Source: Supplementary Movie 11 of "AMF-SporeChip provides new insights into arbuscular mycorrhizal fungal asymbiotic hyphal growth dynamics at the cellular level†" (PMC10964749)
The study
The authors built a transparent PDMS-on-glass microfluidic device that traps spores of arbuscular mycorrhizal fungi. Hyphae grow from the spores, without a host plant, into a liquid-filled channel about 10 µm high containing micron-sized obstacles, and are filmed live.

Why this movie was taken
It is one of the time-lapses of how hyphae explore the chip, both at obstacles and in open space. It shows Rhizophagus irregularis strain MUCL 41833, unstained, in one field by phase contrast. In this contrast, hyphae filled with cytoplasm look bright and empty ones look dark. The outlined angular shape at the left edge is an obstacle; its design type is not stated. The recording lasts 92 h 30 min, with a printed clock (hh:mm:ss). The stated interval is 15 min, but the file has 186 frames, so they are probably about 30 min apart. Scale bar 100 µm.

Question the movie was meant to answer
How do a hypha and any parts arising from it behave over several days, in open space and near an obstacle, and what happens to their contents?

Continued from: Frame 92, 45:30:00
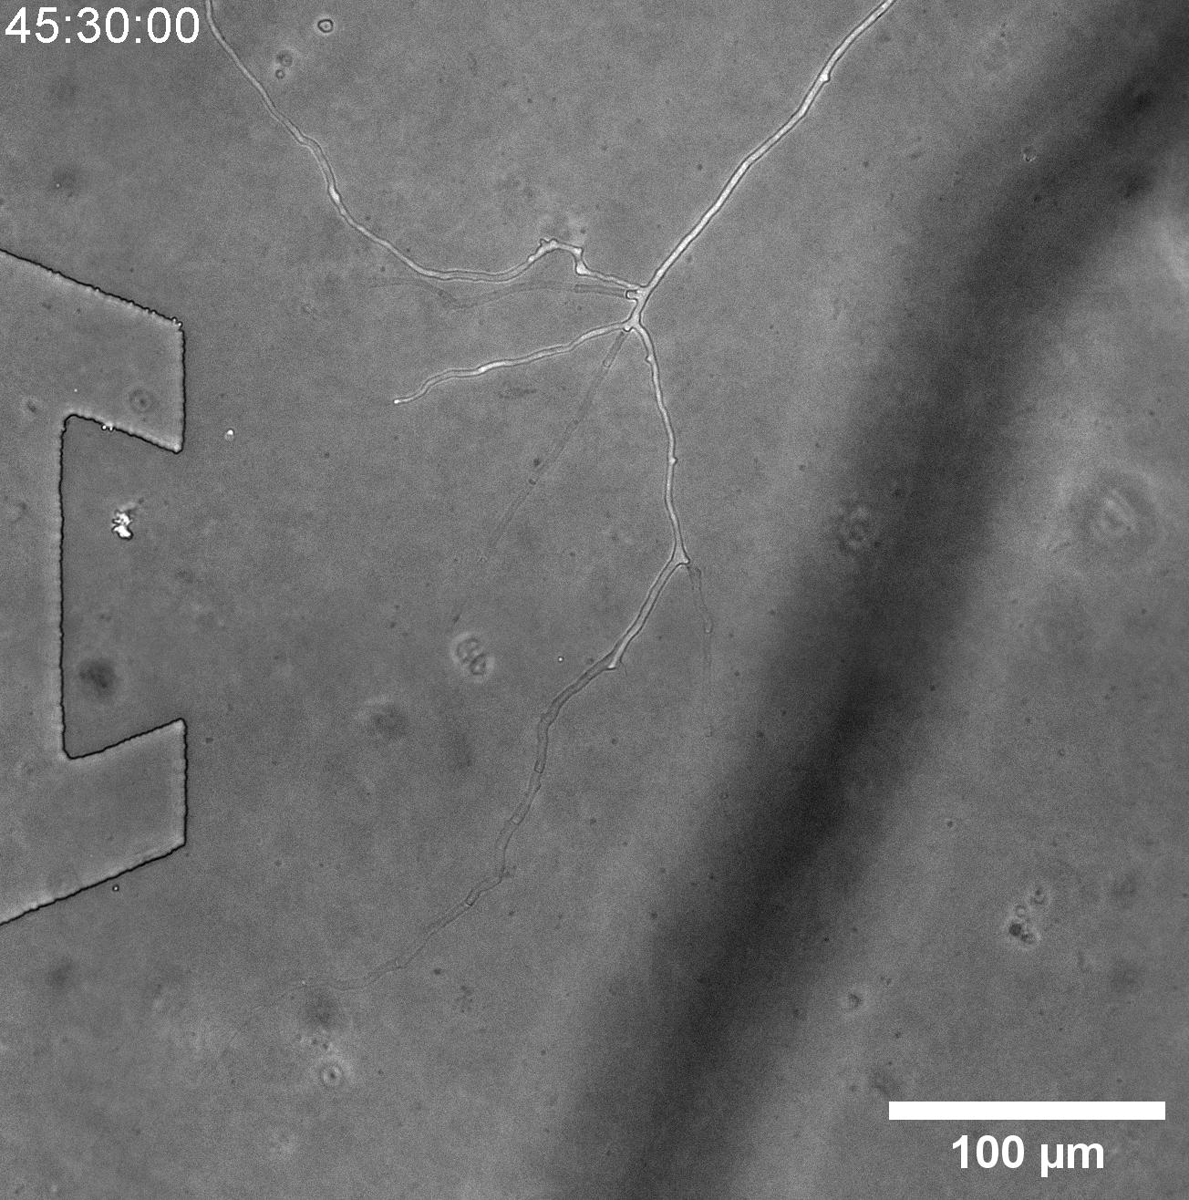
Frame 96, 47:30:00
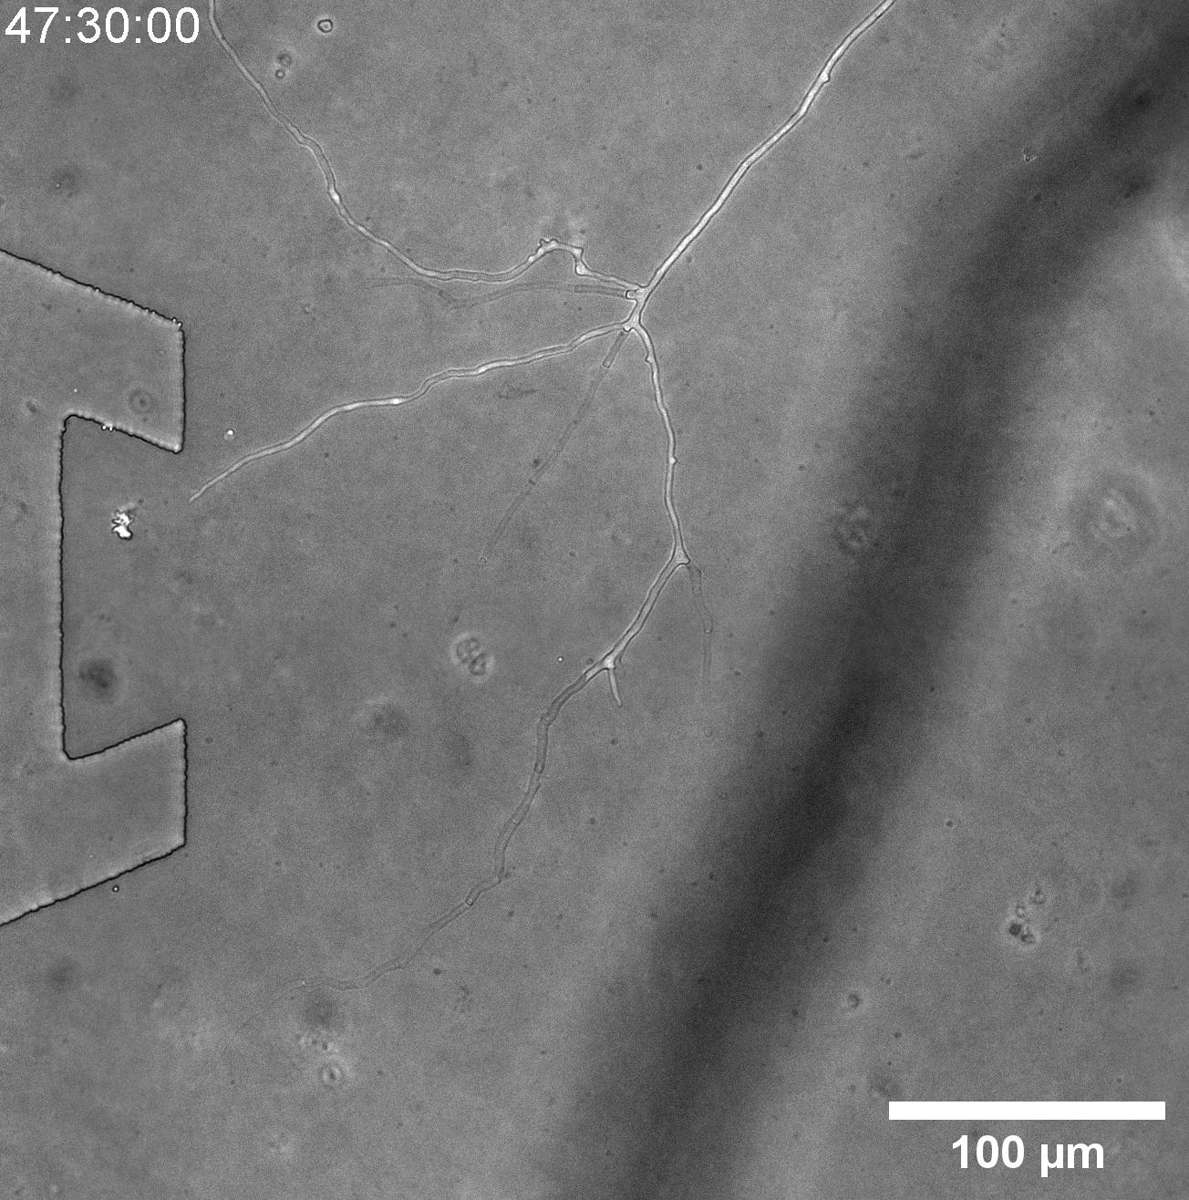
The fungus has now put its effort into the branch heading for the obstacle, whose freshly refilled tip has gone on into fast polar growth. It added about 80 µm in 2 h, its half-hourly steps rising from about 9 to 19, 25 and 31 µm, so the final rate of about 60 µm/h matches the best bursts of the first branches. Such steady acceleration suggests that vesicle delivery and wall expansion at the tip build up gradually. A bright spot remains in the hypha where the tip sat at 45:30, perhaps a local swelling or dense contents left from the arrest. The reversed retraction therefore did not cost this branch its ability to extend. The tip is passing about 15–20 µm from the obstacle's corner toward its recess, still without contact.

On the retracted distal branch, contents spread about 10 µm past the swelling into the old tube by 46:30. A new side branch about 15 µm long then emerged from the swelling itself by 47:30, beside the emptied spur. A former tip pause thus becomes a site of regrowth, while most of the vacated tube beyond stays empty.

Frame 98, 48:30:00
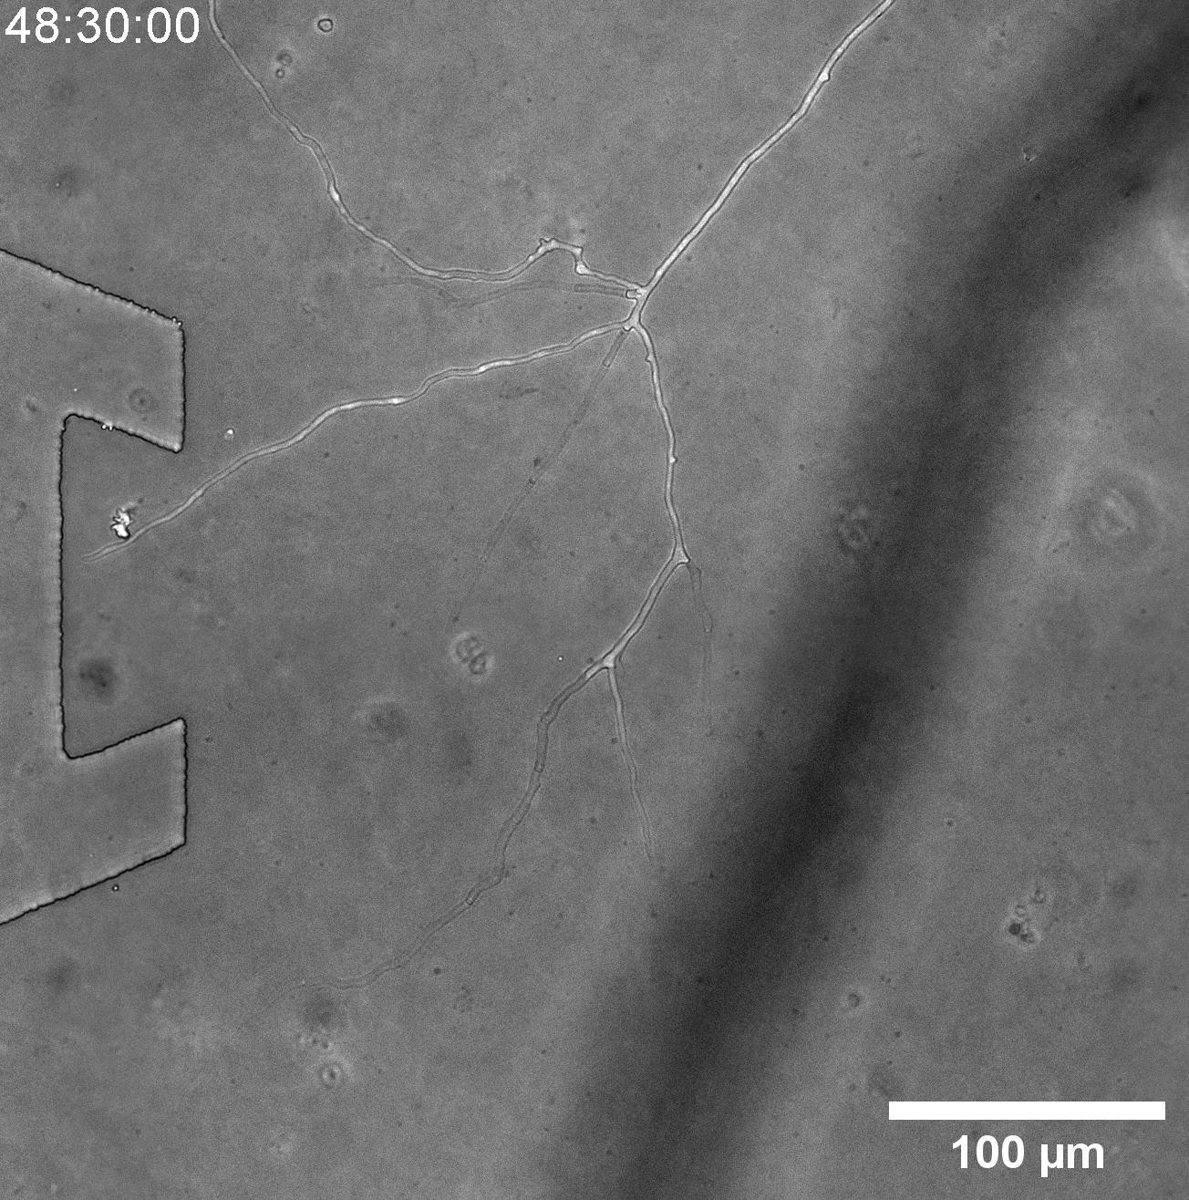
The fungus is now driving two tips at once. The side branch on the retracted distal hypha has become a true leading tip, adding about 27 µm and then 30 µm in successive half hours to reach about 70 µm. It repeats the quick build-up seen in the obstacle-bound branch, and its last step, about 60 µm/h, equals that branch's peak. It enters fresh space while most of the neighbouring vacated tube stays empty, so the fungus is building a new route here rather than refilling the old one.

The obstacle-bound branch entered the recess at a slightly lower pace, about 20–25 µm per half hour. It skirted a particle without stopping or clearly turning, and its tip is now about 8 µm from the recess wall, still without visible contact. Its slowing could reflect shared supply, the particle, or normal fluctuation. However, combined extension did not fall, so the two tips are not simply dividing a fixed supply. The parent remains filled and probably feeds both.

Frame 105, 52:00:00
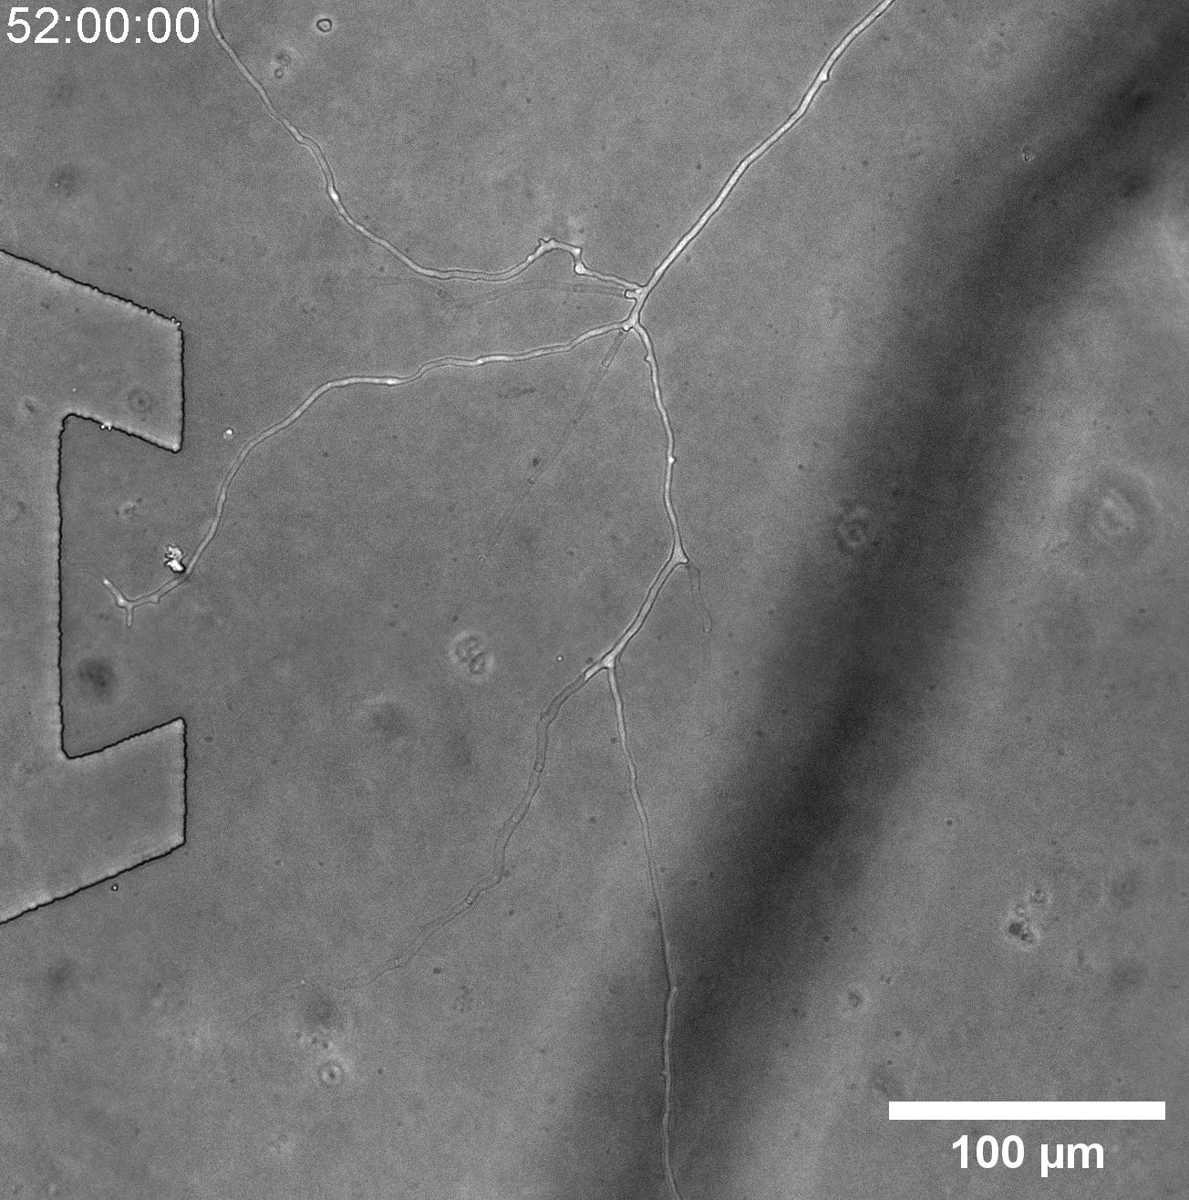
The obstacle-bound branch has made the movie's first contact, and its tip kept growing while its way was blocked. It met the recess wall by 49:00. A small knob on the hypha keeps a constant 13 µm from the point that first touched the wall, so the tube between that point and the wall is new growth, set off at a sharp angle. This piece was about 13 µm long by 49:30 and 30 µm by 50:30. Its extension, probably turgor-driven, pushed the older hypha back and bowed it sideways, carrying the particle about 20 µm by 51:00. By then it had stopped lengthening, and the hypha did not spring back.

At the bend a side branch budded by 50:00, reached about 8 µm by 51:30 and stalled. By 51:30 the filled end had also withdrawn about 20 µm along the new piece, probably as cytoplasm left the blocked tip. Unlike earlier retractions, this one followed contact, though a single case cannot prove cause.

The unobstructed distal branch meanwhile advanced at roughly 25–50 µm/h and left the field by 51:30. The blocked tip's failure is thus local, not a colony-wide halt.

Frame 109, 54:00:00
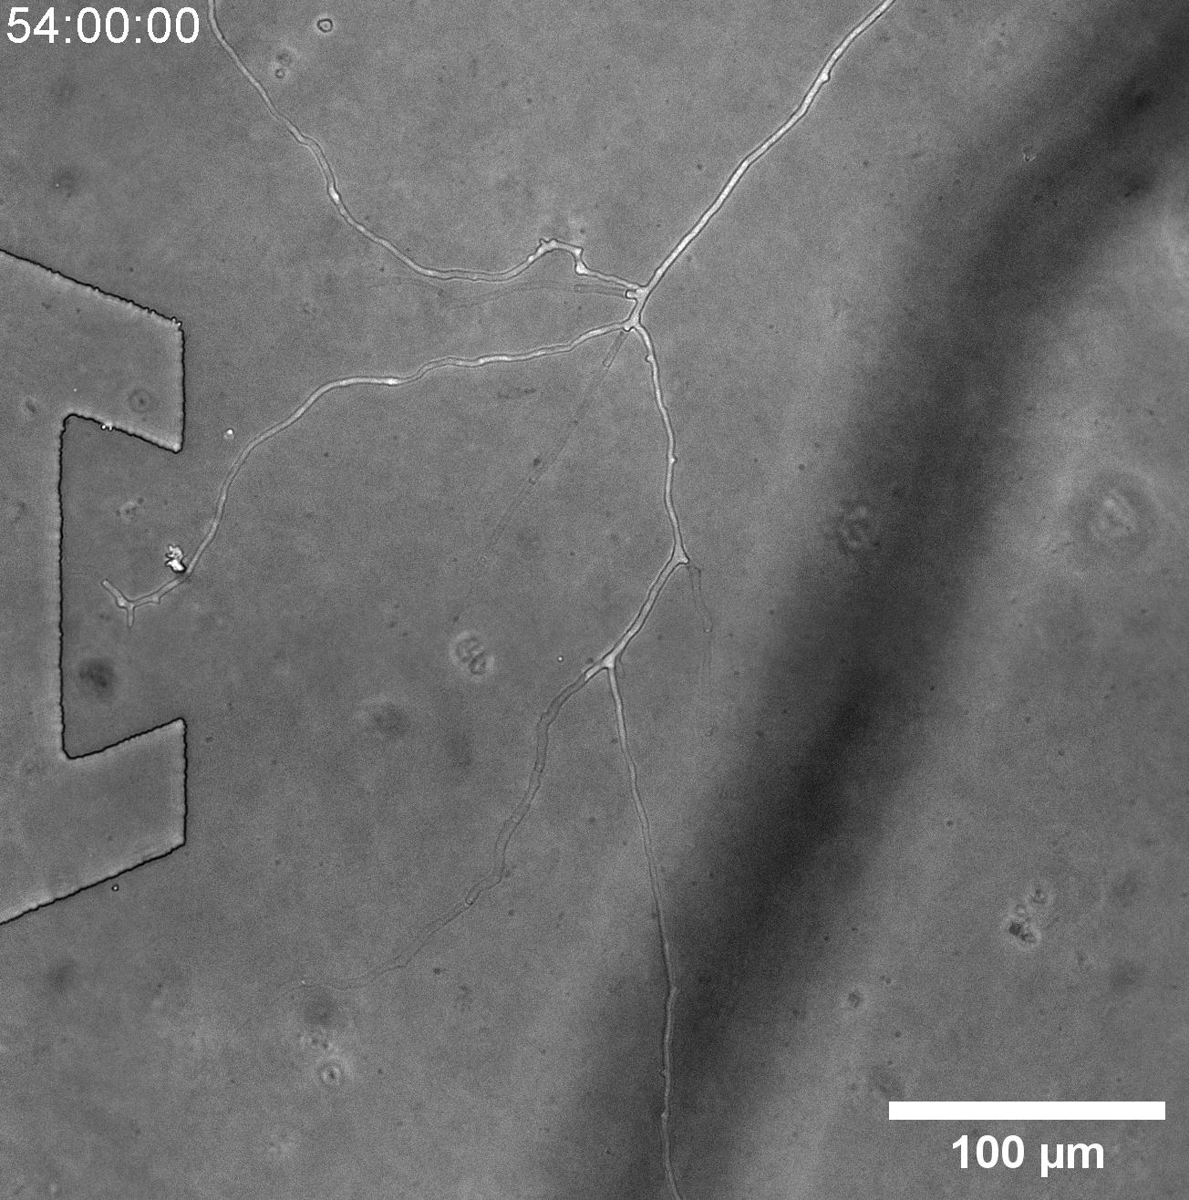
The fungus has paused at the blocked end, neither pushing on nor withdrawing further. The filled end has held its position about 15 µm from the recess wall for the full 2 h, and the short side branch at the bend has not lengthened. The bend and particle have not moved either, so the tube is no longer being pushed, which supports the earlier reading that extension has stopped.

The bright contents in the last few micrometres faded by about 53:00 without the boundary moving. Cytoplasm or refractile material has probably thinned or drained from the terminal segment, although a slight focus change could contribute. A septum may be holding the end, but none is resolved.

Parent, upper branch and distal branch stay filled, though the tips of both branches are out of view, so their growth cannot be judged. The long branch's sealed end stayed quiet for about 6 h before a new branch arose behind it, so this pause need not mean abandonment.

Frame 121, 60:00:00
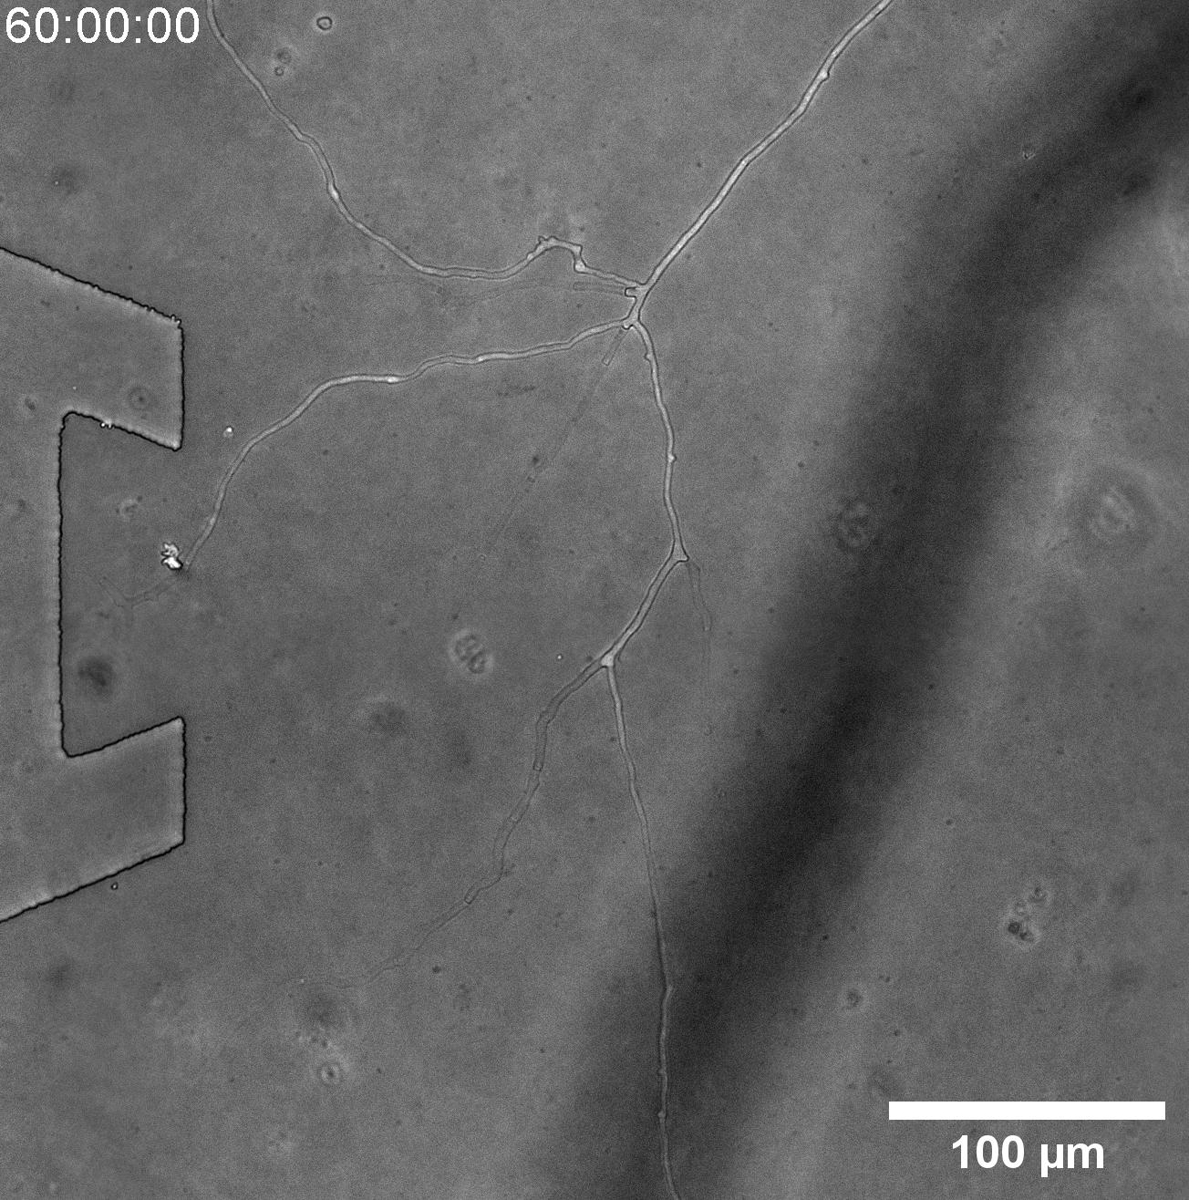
The fungus has now abandoned the blocked end, withdrawing cytoplasm from the bent tube it had built against the recess wall. The filled end drew back roughly 35 µm in two steps: about 20 µm by 55:00, to the small knob behind the bend, and about 15 µm more by 57:00, to the particle, where it has since held. The bend and its short side branch are left as faint, empty wall. The earlier pause was therefore a stage before retraction, with the fading at the tip probably its first sign. A crossbar now shows in the empty tube at the first stop, so a septum probably closed it there. These steps are about half the 35–40 µm crossbar spacing of other emptied tubes, so septa need not be laid down at a fixed distance. The emptied bend keeps its shape, as expected if the angle was built into the wall by growth and does not depend on turgor.

The rest of the branch, the parent and the other two branches remain filled, and no new tip appears in view. The withdrawal is thus local, but growth of the tips outside the field cannot be judged.

